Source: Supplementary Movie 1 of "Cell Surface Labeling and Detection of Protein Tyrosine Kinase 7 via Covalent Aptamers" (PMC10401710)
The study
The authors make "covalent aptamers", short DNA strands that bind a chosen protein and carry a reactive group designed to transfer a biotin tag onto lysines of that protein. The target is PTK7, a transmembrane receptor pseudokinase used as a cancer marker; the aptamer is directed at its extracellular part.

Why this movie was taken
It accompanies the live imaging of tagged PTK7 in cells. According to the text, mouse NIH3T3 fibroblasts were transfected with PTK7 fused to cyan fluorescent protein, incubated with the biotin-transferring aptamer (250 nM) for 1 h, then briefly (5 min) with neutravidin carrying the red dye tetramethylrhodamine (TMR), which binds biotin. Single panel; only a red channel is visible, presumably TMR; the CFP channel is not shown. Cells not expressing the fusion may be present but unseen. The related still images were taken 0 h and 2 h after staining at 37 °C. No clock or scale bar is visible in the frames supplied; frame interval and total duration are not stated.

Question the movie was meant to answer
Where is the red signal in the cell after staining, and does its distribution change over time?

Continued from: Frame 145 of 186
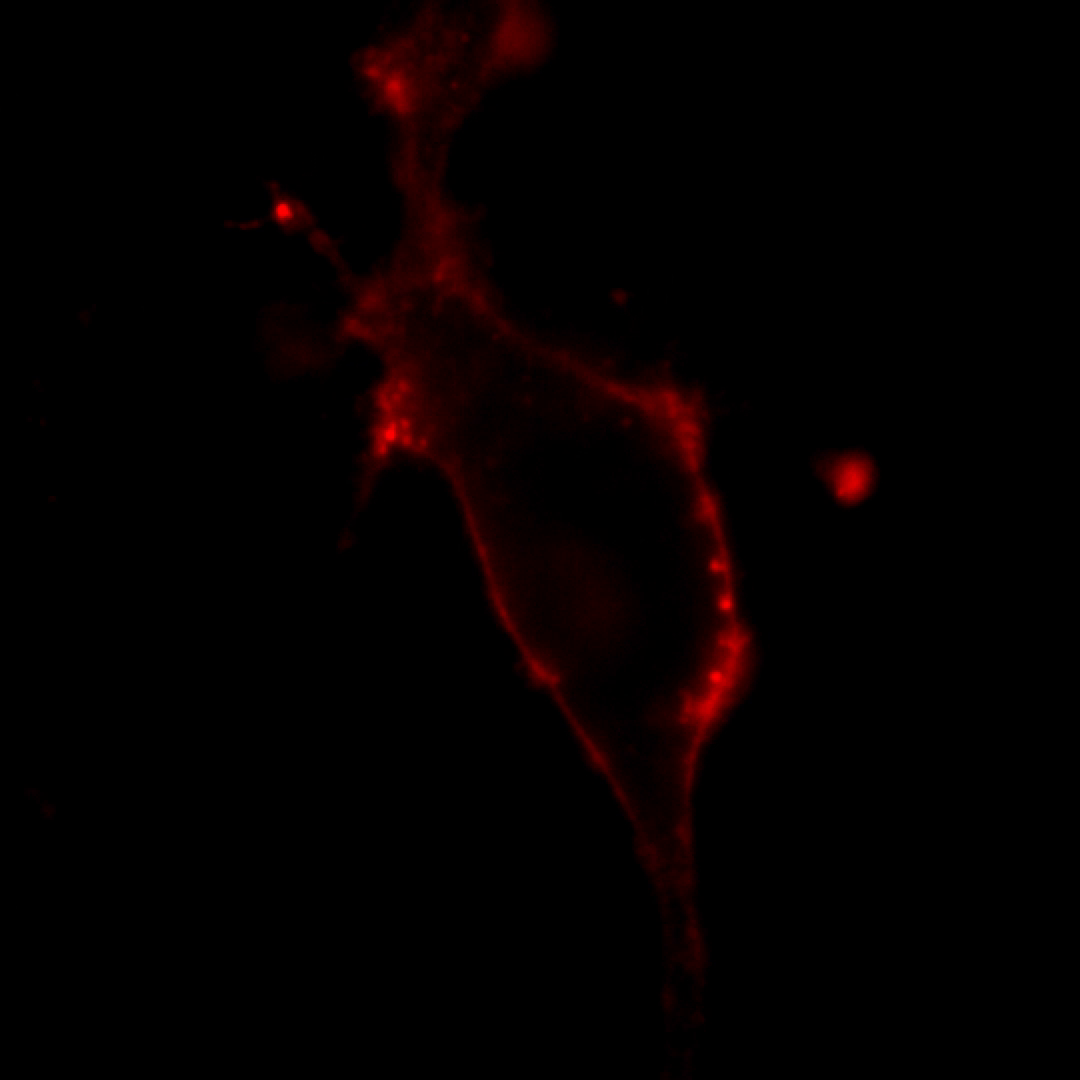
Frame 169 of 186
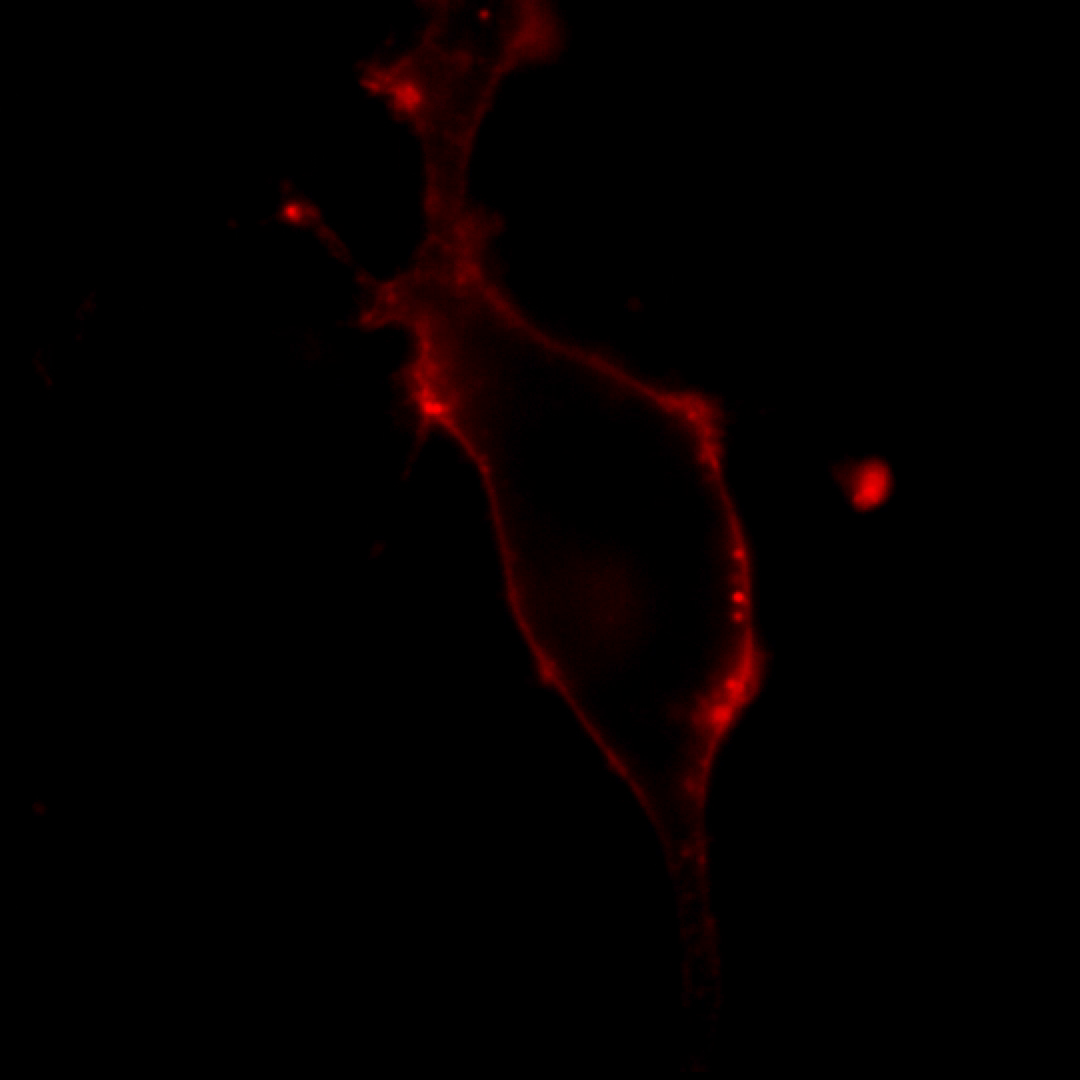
The fibroblast keeps most tagged PTK7 in its plasma membrane, but vesicles just beneath one edge look more plausible. Above the bulge, the beads change in number and spacing, then form a short row set slightly inside a smooth membrane line. Early endosomes or buds trapped under the cortex would look like this; microfolds could too, and no bead moves toward the centre. At the bulge's foot, the haze inside the edge briefly sharpens into a dot and softens again without moving deeper. Another distinct dot persists between the walls of the upper process in the latter part of the interval, an endosome candidate whose origin is unseen. The dot inside the flank ruffle brightens briefly and disappears. Deep in the body, the haze settles into a smooth, rounded patch without granules, probably upper membrane over a thick part of the cell, seen out of focus.

The cell also keeps drawing in: its footprint in view falls by about a tenth. Opposite the beads, the lobe's base retreats well beyond the drift, and its granules gather into one compact node. The thread shortens to a spike, separated from its faint former tip, which fits actomyosin pulling the margin back while the retraction fibre thins or breaks. The bright body outside the cell stays sharp, so a focal rise is unlikely to explain that gap or the fading filament on the upper arm.

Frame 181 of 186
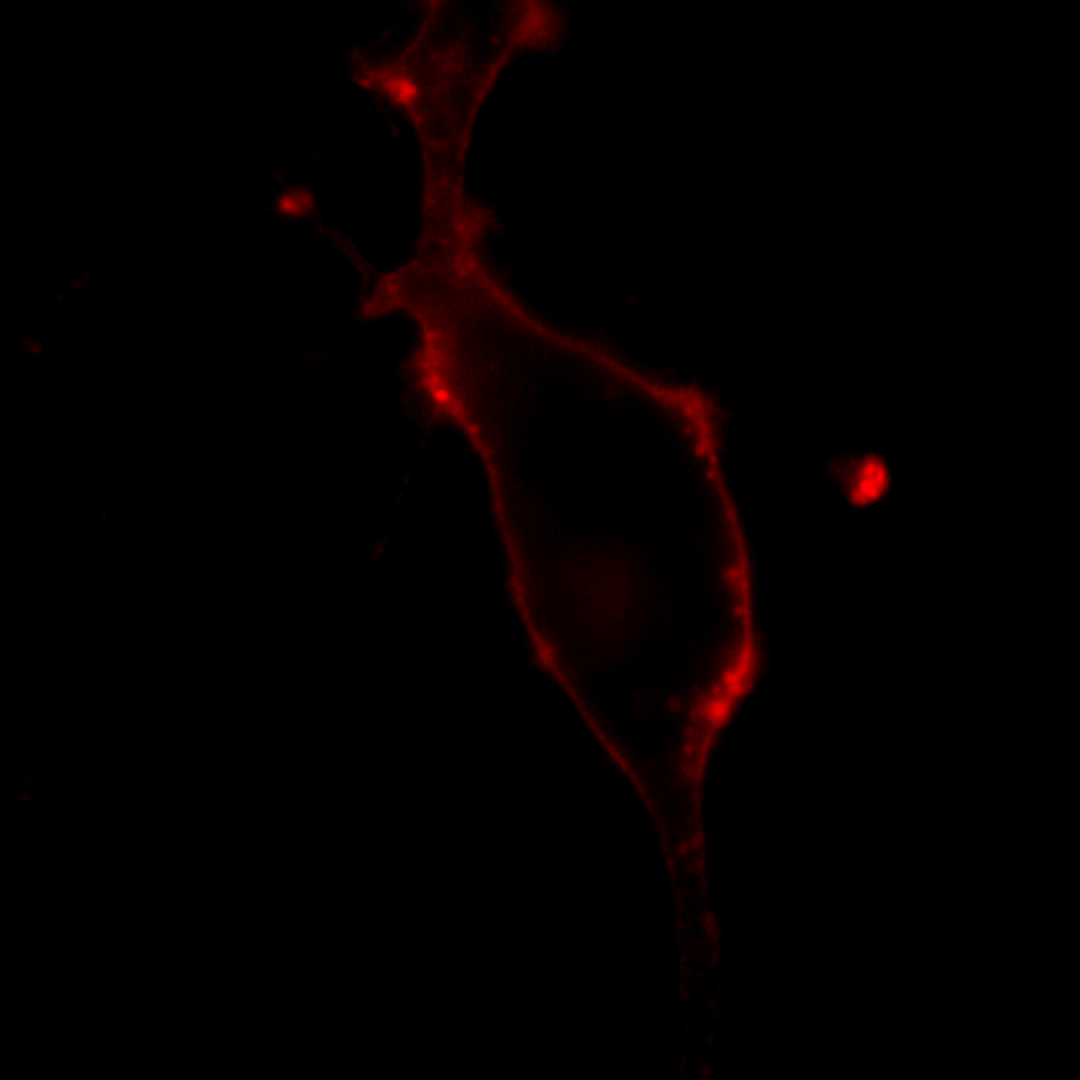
The fibroblast still holds most of its tagged PTK7 in the plasma membrane, and the vesicles suspected beneath the edge above the bulge do not build into inward traffic. That neat row breaks up, first leaving one clear bead, then two softer granules on the membrane's inner side. They cannot be matched one to one with the earlier beads. Buds, early endosomes or microfolds shifting in and out of focus all remain possible. At the bulge's foot, the small separate dot sharpens again from haze, at nearly the place where it was seen before. It persists near the edge without moving deeper, which fits a lingering endosome or a fixed fold, so it is the longest-lasting candidate but not evidence of transport. The candidate in the upper process drifts out of view, and the deep rounded haze is unchanged.

On the opposite side, the compact node moves further into the body while the former lobe tip stays put, consistent with continued actomyosin retraction. Faint dots now span the gap between them, so the fibre has probably thinned and beaded, or lies partly out of focus, and has not simply snapped. The ragged corner at the upper arm's base smooths, as if its small projections were withdrawn.

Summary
PTK7 is a single-pass membrane receptor. The aptamer is designed to leave biotin on its outer part, and membrane-impermeant TMR-neutravidin then marks mainly the receptor exposed during a short pulse. With no clock, times are frame numbers; the 186 frames hold only 31 distinct images, each repeated six times, so small structures can move unseen between them. At frame 1 the fibroblast carries this cohort as a thin, nearly continuous line along its body and processes. By frame 49 its margin has become angular, with an edge arched between two corners, as actomyosin tension between adhesions would produce. The lower corner becomes a finger-like lobe, whose tip retreats up to about frame 115; its base then pulls back, leaving a thread and faint tagged material by frame 181. Over the movie the cell's footprint in view shrinks by nearly 40% and the lower process narrows to about a third. At similar focus early and late (frames 43 and 175) both changes remain large, so they are not just focal. Meanwhile the surface signal becomes uneven, with beads and thick patches. Small dots appear inside the edge, but none is followed from the surface to the cell centre. The upper-body granules appear as focus rises and largely vanish when it drops after frame 127, while the membrane outline persists to frame 181.

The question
The movie answers this largely. The TMR signal lies mainly at the plasma membrane at the start (frame 1) and near the end (frame 181). Its distribution changes from a fairly even line to a patchier one as the margin remodels (frames 49, 109 and 127). There is no visible bulk internalisation: the share of signal lying well inside the outline is about a quarter until frame 121 and about a tenth at the end, though the lower focal plane and smaller cell contribute. Limited uptake is not settled. The granules at frames 109 and 127 were probably upper membrane, and the smooth rounded haze at frame 181 is probably membrane out of focus. The best endosome candidate is a dot just inside the foot of the bulge, which comes and goes near one place from frame 139 to 181 without moving deeper. Without a clock, I cannot match these frames to the 0 h and 2 h stills, and without CFP the signal's identity as PTK7 is inferred.

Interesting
The cell's total signal falls by about half between frames 7 and 181. Part comes with the focal drop after frame 127 and part with the shrinking footprint. A bright body outside the cell is not dimmer at similar focus, although it saturates, so bleaching alone is a weak explanation. Shedding is possible: MT1-MMP and ADAM proteases cut PTK7's ectodomain, which carries the tag [PMC4007575]. Z-stacks, a metalloprotease inhibitor and TMR measured in the medium would test it.

Labelled membrane becomes beaded, often without visible inward movement (frames 127, 145 and 181). Tetravalent neutravidin may cluster receptors, or the beads may be microfolds or stalled buds. In muscle cells, streptavidin-coated quantum dots cross-linked acetylcholine receptors and drove their endocytosis [PMC3934987], so the modest uptake here is notable. My confidence in clustering is low. Comparing monovalent streptavidin with neutravidin, alongside a membrane dye, would separate clusters from folds; a surface acid wash or quencher that spares internal dye would reveal true vesicles.

The cell shrinks, its edges arch, and its retracting lobe leaves tagged material on the substrate (frames 109–181). This could be ordinary contractility, stress from light, or an effect of cross-linking PTK7. Membrane PTK7 lowered myosin light chain phosphorylation in fibrosarcoma cells [PMC4007575], so overexpression alone would not obviously predict contraction. I am sure of the shape change, unsure of the cause. Untransfected, unlabelled and low-light controls, plus a ROCK or myosin inhibitor, would distinguish these.

